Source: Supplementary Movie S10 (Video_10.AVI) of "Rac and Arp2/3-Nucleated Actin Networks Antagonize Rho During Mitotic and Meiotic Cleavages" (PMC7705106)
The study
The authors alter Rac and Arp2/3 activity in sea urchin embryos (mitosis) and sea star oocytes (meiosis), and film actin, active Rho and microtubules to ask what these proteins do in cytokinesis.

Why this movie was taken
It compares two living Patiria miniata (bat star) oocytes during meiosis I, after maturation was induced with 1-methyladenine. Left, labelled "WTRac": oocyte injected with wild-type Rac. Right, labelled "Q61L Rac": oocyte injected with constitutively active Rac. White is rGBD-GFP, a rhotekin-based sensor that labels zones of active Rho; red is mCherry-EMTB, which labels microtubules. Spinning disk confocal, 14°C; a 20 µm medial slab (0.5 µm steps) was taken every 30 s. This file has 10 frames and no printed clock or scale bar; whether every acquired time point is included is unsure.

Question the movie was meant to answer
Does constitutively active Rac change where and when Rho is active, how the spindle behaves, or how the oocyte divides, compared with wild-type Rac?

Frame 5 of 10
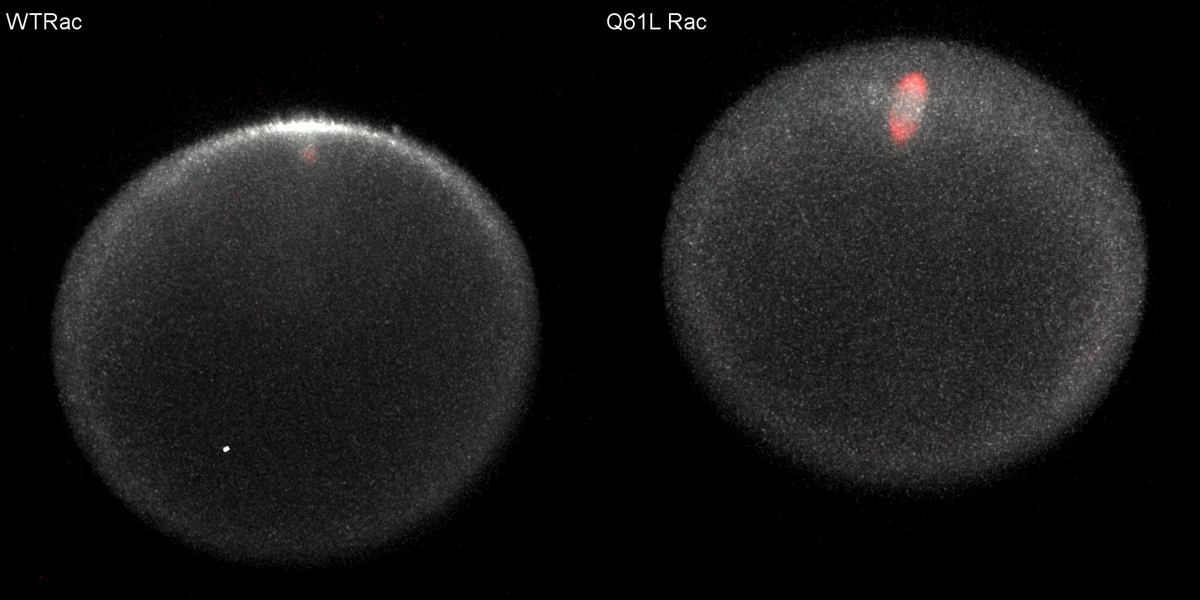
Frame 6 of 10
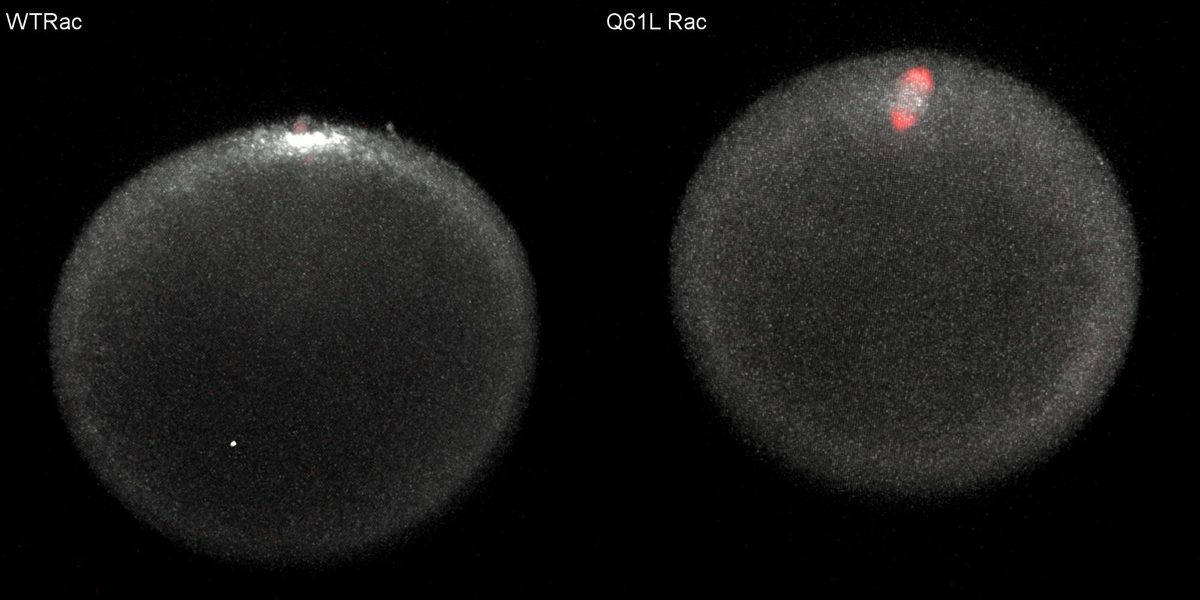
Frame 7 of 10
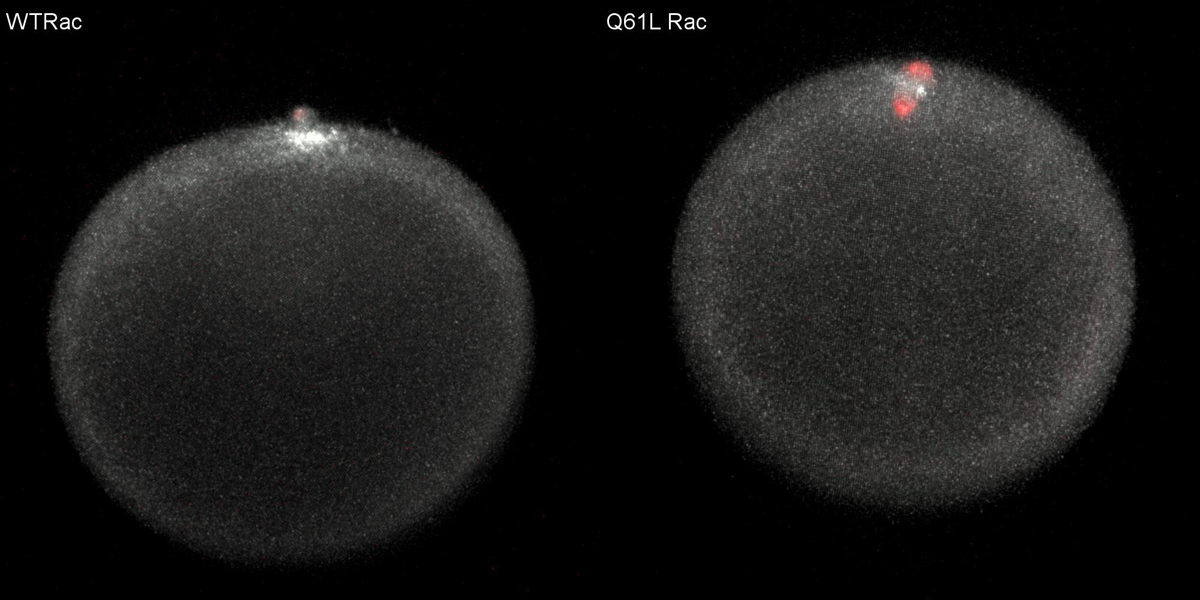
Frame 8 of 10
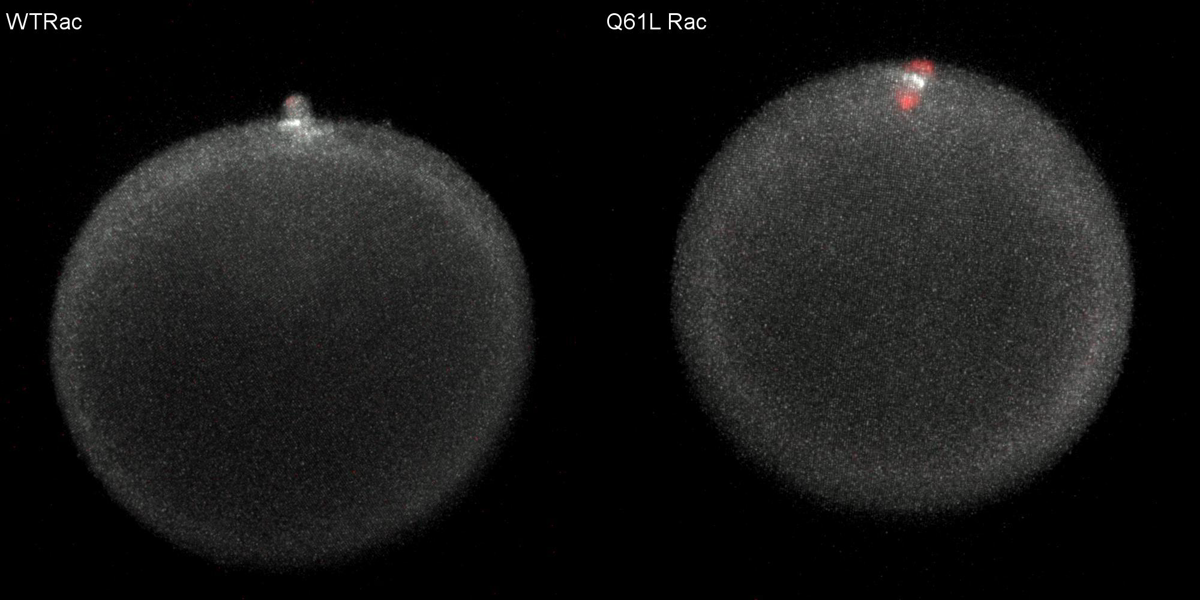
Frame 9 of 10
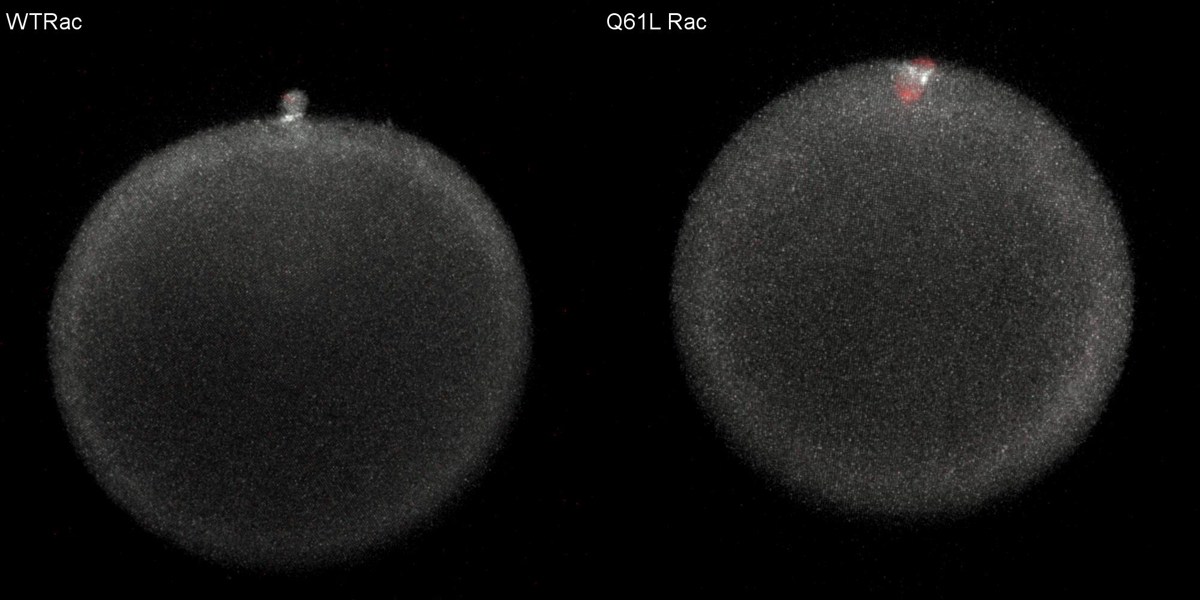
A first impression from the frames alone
The spindle shortens instead of elongating while Rho is active between its poles. Seen: after a slight separation up to about frame 5, the EMTB poles come about a third closer together by frame 10. The inner pole moves outward most, the spindle tilts and EMTB dims from frame 9. Established: anaphase spindles normally hold or increase pole separation, and in oocytes the outer pole passes into the bud. Inference: the spindle may collapse against a cortex that does not yield, or the inner pole may be drawn outward by contraction at the midzone. Either could leave both chromosome sets in the egg.

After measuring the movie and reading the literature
Failed polar-body spindle looks shorter at cortex
In one sea star egg with overactive Rac, the two ends of the dividing spindle appear to move closer together once one end reaches the egg surface, but this could be tilting out of view or ordinary late dismantling, and no true shortening could be tested.

A sea star oocyte makes its first polar body by pushing one spindle pole through the surface and pinching it off. With Rac locked on, the push fails although Rho still becomes active between the poles. The first reader noticed that this stranded spindle gets shorter.

The test that would decide the matter, 3D pole distance in several oocytes, cannot be run: the file is a projection of one plain-Q61L oocyte without pole or chromosome markers. What is seen is a projected shortening in that oocyte. Lobe centroids separate by a fifth up to frame 5, then close by 23%; peaks close by 36% and half-maximum length by 30%. Other settings give 27-31%. The inner lobe moves outward most, in-image tilt grows from 16 to 35 degrees, and EMTB dims from frame 7. The fall begins as the outer tip meets the egg edge.

Cause is untested. An out-of-plane tilt of about 40 degrees would produce the whole effect inside the slab (approximate scale). The Rho band thickens along the axis by frame 10, compatible with tilt. The outer lobe loses 88% of its signal and flattens, which shifts its centre. Against this, separation already falls 10-16% at frames 7-8 with bright lobes, and the tilt limit at frame 9 is slightly too small.

Neither of two other failing spindles repeats it cleanly. Q61L/F37A lobes go from about 50 to 84 px, then 74; Q61L with CK-666 from 36 to 65, then about 60 once Rho brightens. A dividing DMSO control also falls 16%. Small late falls are therefore common, though smaller than in the Q61L cell. The two failing spindles lie along the surface, so pressing against the cortex is not tested. In the paper's Fig 5D, two of four Q61L spindles with midzone Rho are long, about 20 um by eye, so midzone Rho does not require a short spindle.

The premise of elongation is also weak: normal starfish meiosis I lacks anaphase B, and worm meiotic spindles shorten in anaphase A. The source reports failed extrusion, midzone Rho and unaffected spindle migration and rotation, without spindle length in what I read. Its time stamps suggest that the two halves of this movie are not synchronised (inference).

I judge the projected shortening confirmed and ordinary causes most likely (about 75%). True shortening against an unyielding cortex remains possible (about 12-15%), on one oocyte.

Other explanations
1. Compression against a cortex that does not protrude, with true 3D shortening (about 15% as main cause). Seen for: the fall starts as the outer tip meets the edge; lobe flattens; inner pole catches up. Against: 1 oocyte, no force evidence; S11 and S12 spindles are parallel to the cortex, so they neither support nor exclude it.
2. Rho/actomyosin contraction at the midzone drawing the poles together (about 5%). For: Rho band bright at f7-9; in S12 separation dips from 65 to about 60 px around the time Rho brightens. Against: S11 poles go from 62 to 84 px with bright Rho; two of the four Q61L spindles in Fig 5D have midzone Rho with lobes about 20 um apart (eyeballed); a ring constricts across the axis rather than along it.
3. Pure tilt out of plane (about 30%, counted inside the 75%). Not excluded by any frame except marginally f9.
4. Microtubule loss and lobe shrinkage alone (about 20%, inside the 75%). Weakened because the fall starts at f7-8 with bright lobes.
5. Drift or egg shape change: rejected as sole cause, since both lobes are measured in the same frame.
6. Both chromosome sets stay in the egg: not testable, chromosomes are not labelled; it would follow from the reported extrusion failure, not from shortening.
About 5% is left for causes not considered.

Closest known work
Nearest: PMC12542822 (opened), starfish oocytes: normal MI has no midzone-driven anaphase B, and Mos-MAPK prevents pole separation. Same: a starfish MI spindle that does not elongate. Differs: no Rac manipulation; no net shortening in the passages read.
PMC10775986 (opened), C. elegans: meiotic spindles shorten before and during anaphase A, then elongate; weakly crosslinked spindles bend in a myosin-dependent way and polar bodies go wrong. Same: anaphase spindle shortening and contractile deformation are known. Differs: worm, crosslinker loss, bending.
PMC6168559 (opened), mouse MI: the spindle elongates and migrates, the lagging pole also moves toward the cortex. Same: inner pole moving outward. Differs: elongation and successful protrusion.
PMC7705106 (source, opened): failed extrusion with midzone Rho.
PMC8448345 and PMC7571700: seen only in search results.
Left as new: only a possible shortening of a docked spindle under active Rac, in 1 oocyte and in projection.

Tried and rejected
WT pair in the same movie: EMTB too weak and masked by Rho (inner lobe 0.2-8 grey levels at f6-10 against local noise maxima of 4-6), so an apparent 35 to 30 px fall is not used. Tracking failed or is unreliable in S11 f11, f14, f15; S12 f4-13 (box edge), f22 (near box edge), f23-26 (one lobe only); S13 f9-10 and f17-18; these are not used. Corrected from my first draft: S12 does not keep separating after Rho brightens; it dips from 65 to about 60 px, so only S11 argues against midzone contraction among the movies. Drift rejected as sole cause.

